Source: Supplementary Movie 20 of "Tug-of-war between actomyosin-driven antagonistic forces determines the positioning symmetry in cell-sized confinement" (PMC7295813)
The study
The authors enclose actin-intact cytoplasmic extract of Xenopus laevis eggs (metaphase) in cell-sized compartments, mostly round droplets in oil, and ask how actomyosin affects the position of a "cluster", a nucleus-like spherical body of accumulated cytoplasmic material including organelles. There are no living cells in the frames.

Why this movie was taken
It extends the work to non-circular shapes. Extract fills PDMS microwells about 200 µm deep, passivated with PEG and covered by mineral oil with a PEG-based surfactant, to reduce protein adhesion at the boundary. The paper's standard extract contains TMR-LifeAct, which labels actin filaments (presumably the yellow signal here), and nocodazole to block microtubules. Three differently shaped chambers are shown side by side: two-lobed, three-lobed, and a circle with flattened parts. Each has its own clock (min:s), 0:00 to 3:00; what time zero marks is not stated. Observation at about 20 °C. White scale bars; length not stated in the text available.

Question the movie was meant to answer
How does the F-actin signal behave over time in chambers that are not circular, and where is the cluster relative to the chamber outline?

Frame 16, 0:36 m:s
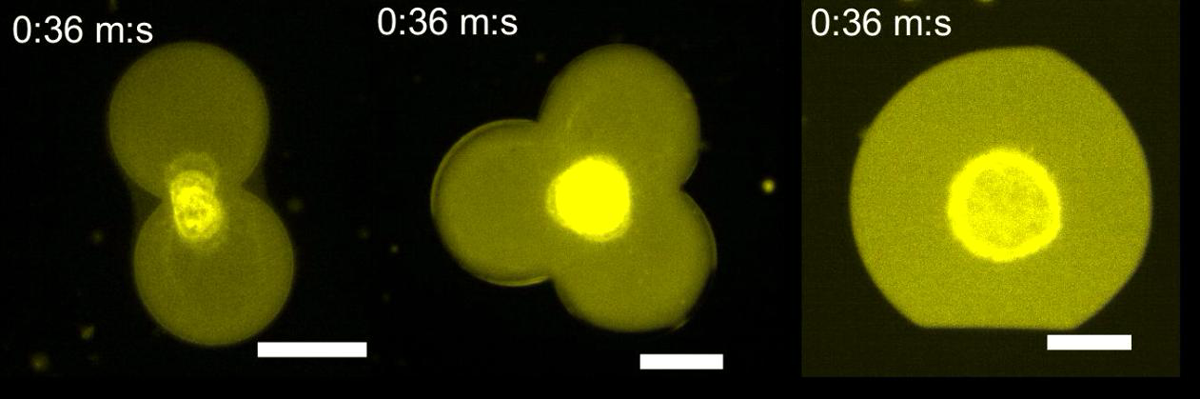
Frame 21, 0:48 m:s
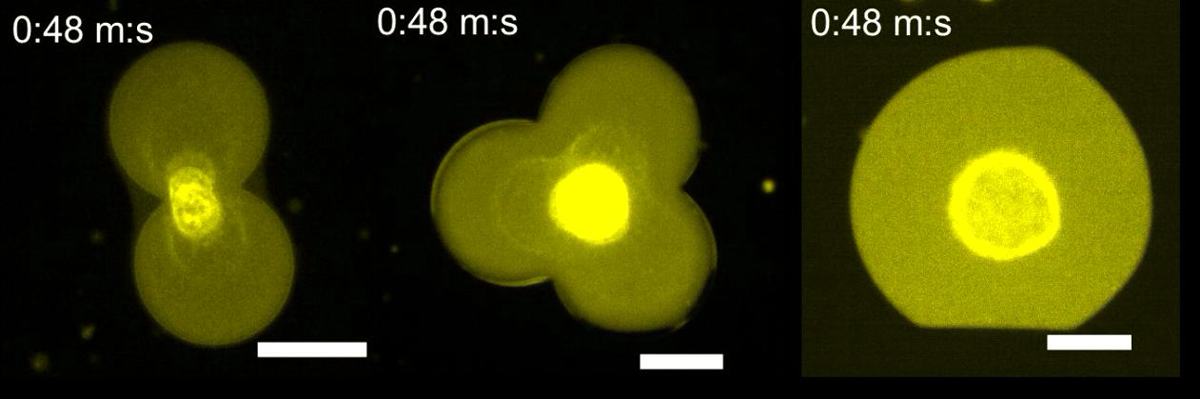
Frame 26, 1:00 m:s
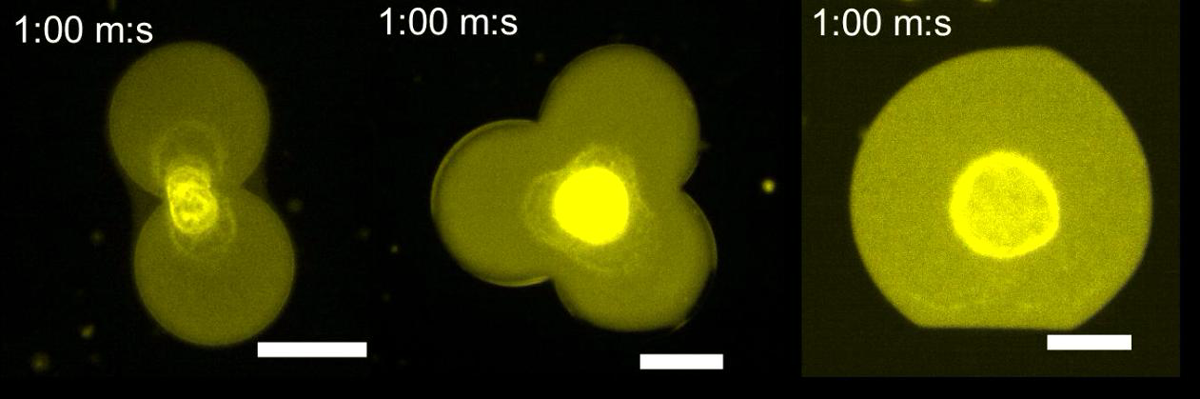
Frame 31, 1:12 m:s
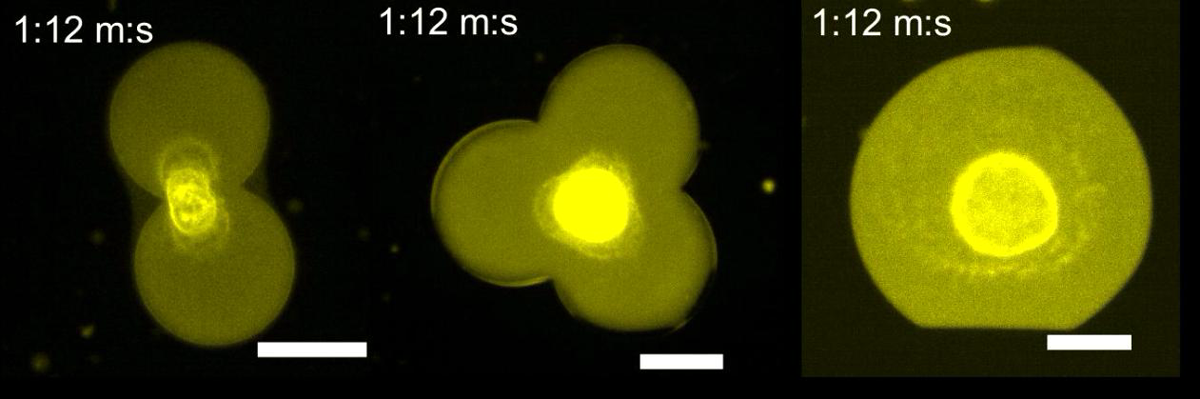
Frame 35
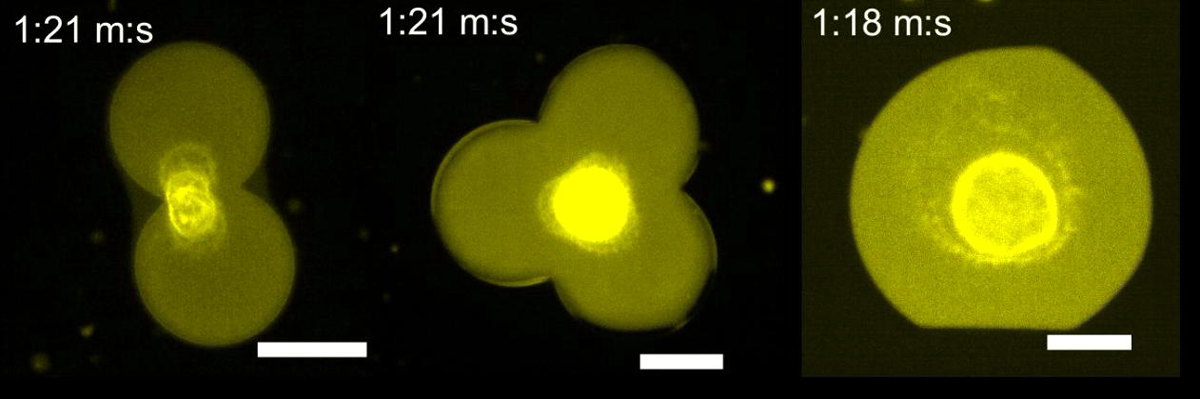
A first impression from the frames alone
Clusters in the lobed chambers swing once per actin cycle; the flattened circle's cluster does not. Seen: each of these clusters creeps toward the lobe where new LifeAct strands first show, turns near 0:36, 1:36 and 2:35 to 2:45, then moves back as the arcs close. The excursion is a few per cent of cluster length, up to about a tenth. The two clusters swing in opposite directions, so shared stage drift is an unlikely cause. The flattened circle's cluster stays put although its wave also arrives unevenly. Inference: uneven timing between lobes gives a net force on the cluster, first outward while the network rebuilds, then restoring. The flattened circle may be still because its cluster is larger, because its patchy network transmits less force, or because a single compartment has no separate lobes to pull out of step. The study's bridge-versus-wave model for round droplets could extend to this case, but no bridge is visible here.

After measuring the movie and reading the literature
Clusters rock back and forth with actin waves
In two lobed chambers the dense central body rocks by about 4 to 10% of its length once per actin wave; what drives it was not tested, and the paper already shows the same kind of rocking, much larger, in a round droplet.

First, what is missing. No movie opened perturbs one lobe, no second chamber of any shape was found, and a loss-of-wave control (Movie 8) could not be read. So the cause is untested. The flattened circle, with a bottom-to-top wave delay at least as long as in the lobed chambers, does not swing, which speaks against timing alone.

The swing itself is real, in 2 of 2 lobed chambers. Each cluster moves as a body once per actin wave: top and bottom edges travel together, the three-lobed track is independent of threshold, and in the two-lobed chamber interior texture gives the same path, with an injected swing recovered at slope 0.998. Turns fall near 0:36, 1:36 and 2:34 to 2:43, as the first reader wrote, with strokes of about 4 to 10% of cluster length. The two clusters move in opposite vertical directions and wall drift is subtracted. In the three-lobed chamber the sideways edges agree poorly, so only the vertical swing is secure. In the flattened circle edges breathe rather than travel, and interior texture stays within 1.4% of the diameter.

The lobes are out of step. In the two-lobed chamber the lower arc leads the upper by about 12 to 14 s in 3 of 3 cycles; in the three-lobed chamber upper precedes left in 3 of 3, the third by a single image. The fast stroke is away from the leading lobe as its arc closes, in both chambers. The slow return could be the push of the lagging arc, a pull by rebuilding network, or relaxation. It coincides with the lagging arc only in the two-lobed chamber and only in the band closest to the cluster (r = 0.76), where the cluster's own glow interferes; in the three-lobed chamber it outlasts the arc. Alternate pushing is my best guess at about 50%; the published tug-of-war stays at about 35%. The wave is not simply restoring, since it carries the three-lobed cluster beyond the chamber centroid.

Lobes are not necessary: one round droplet, Movie 12, swings much more, with a 92 to 96 s period. The source paper plots that oscillation and attributes it to waves against bridges. For shaped chambers the passages I read say only that waves are robust and clusters mostly central. What is left as new is a small swing in two lobed chambers, a new case of a published behaviour.

A decisive test is to cut or inactivate the network in the lagging lobe only: alternate pushing predicts loss of the return stroke, a pull from the leading lobe predicts that it survives.

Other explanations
1. First reader's and paper's tug-of-war: network or bridge pulls outward between waves and the wave pushes back (about 35%). For: outward creep continues while no arc is visible; in the paper, laser cuts released a cluster (Fig. 4c) and bridges are seen (Fig. 4a). Against: no bridge visible here; PEG said to suppress bridges; the three-lobed wave stroke carries the cluster past the chamber's centroid, so it is not simply restoring.
2. Elastic or viscous relaxation after each stroke (about 12%, could coexist). For: slow return in the three-lobed chamber outlasting the lagging arc. Untested.
3. Halo brightening, threshold artefact, or stage and chamber drift (about 3%). Against: edges co-move vertically, thresholds agree, wall subtracted, clusters move in opposite vertical directions. Halo does explain the apparent 2-4 px centroid jumps in the flattened circle.
Why the circle is still (size, patchy wave, geometry) cannot be separated with one chamber.

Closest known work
Nearest: PMC7295813 (the source, opened): wave-linked cluster oscillation in a round droplet. Same: extract, actin waves, periodic back-and-forth. Different: larger stroke, round, visible bridges. Left as new: a small swing in 2 of 2 lobed, PEG-passivated chambers with staggered lobe waves, absent in 1 of 1 flattened circle.
PMC13639344 (2026 review by the group, opened in part): retells the tug-of-war and says waves become asymmetric once the cluster is off-centre; no swing in shaped chambers in the parts read.
PMC7173961 (opened, passages): Xenopus extract droplets with persistent contraction; centred aggregates show confined random fluctuations uncorrelated on their 0.5 min resolution; no periodic swing in the passages read.
Other search hits were not opened; none had a matching title or opening.

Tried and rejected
First edge and kymograph run used wrong centres, redone in a check. Two-lobed thresholds of 180 and above fail as the cluster dims. Three-lobed texture matching fails at saturation. Movie 2 edge tracking, even late and unsaturated, gave about 6 px SD on all edges and r about 0.33: undecided. Movie 8 gave no usable loss-of-wave control, Movie 1 is saturated.
Movie 12 timing, reported in full: outward velocity correlates with the centre-side band at 0.83 when the band leads by 12-16 s, but only 0.32 at zero lag; edge-side band -0.10 at zero lag, -0.74 when it leads by 28 s. The centre-side band rises as the cluster nears it, so this cannot show that the wave pushed. I dropped it as support.
Not run: bright-field cluster tracking against halo-free arc positions in Movie 12; any perturbation; more chambers of each shape.

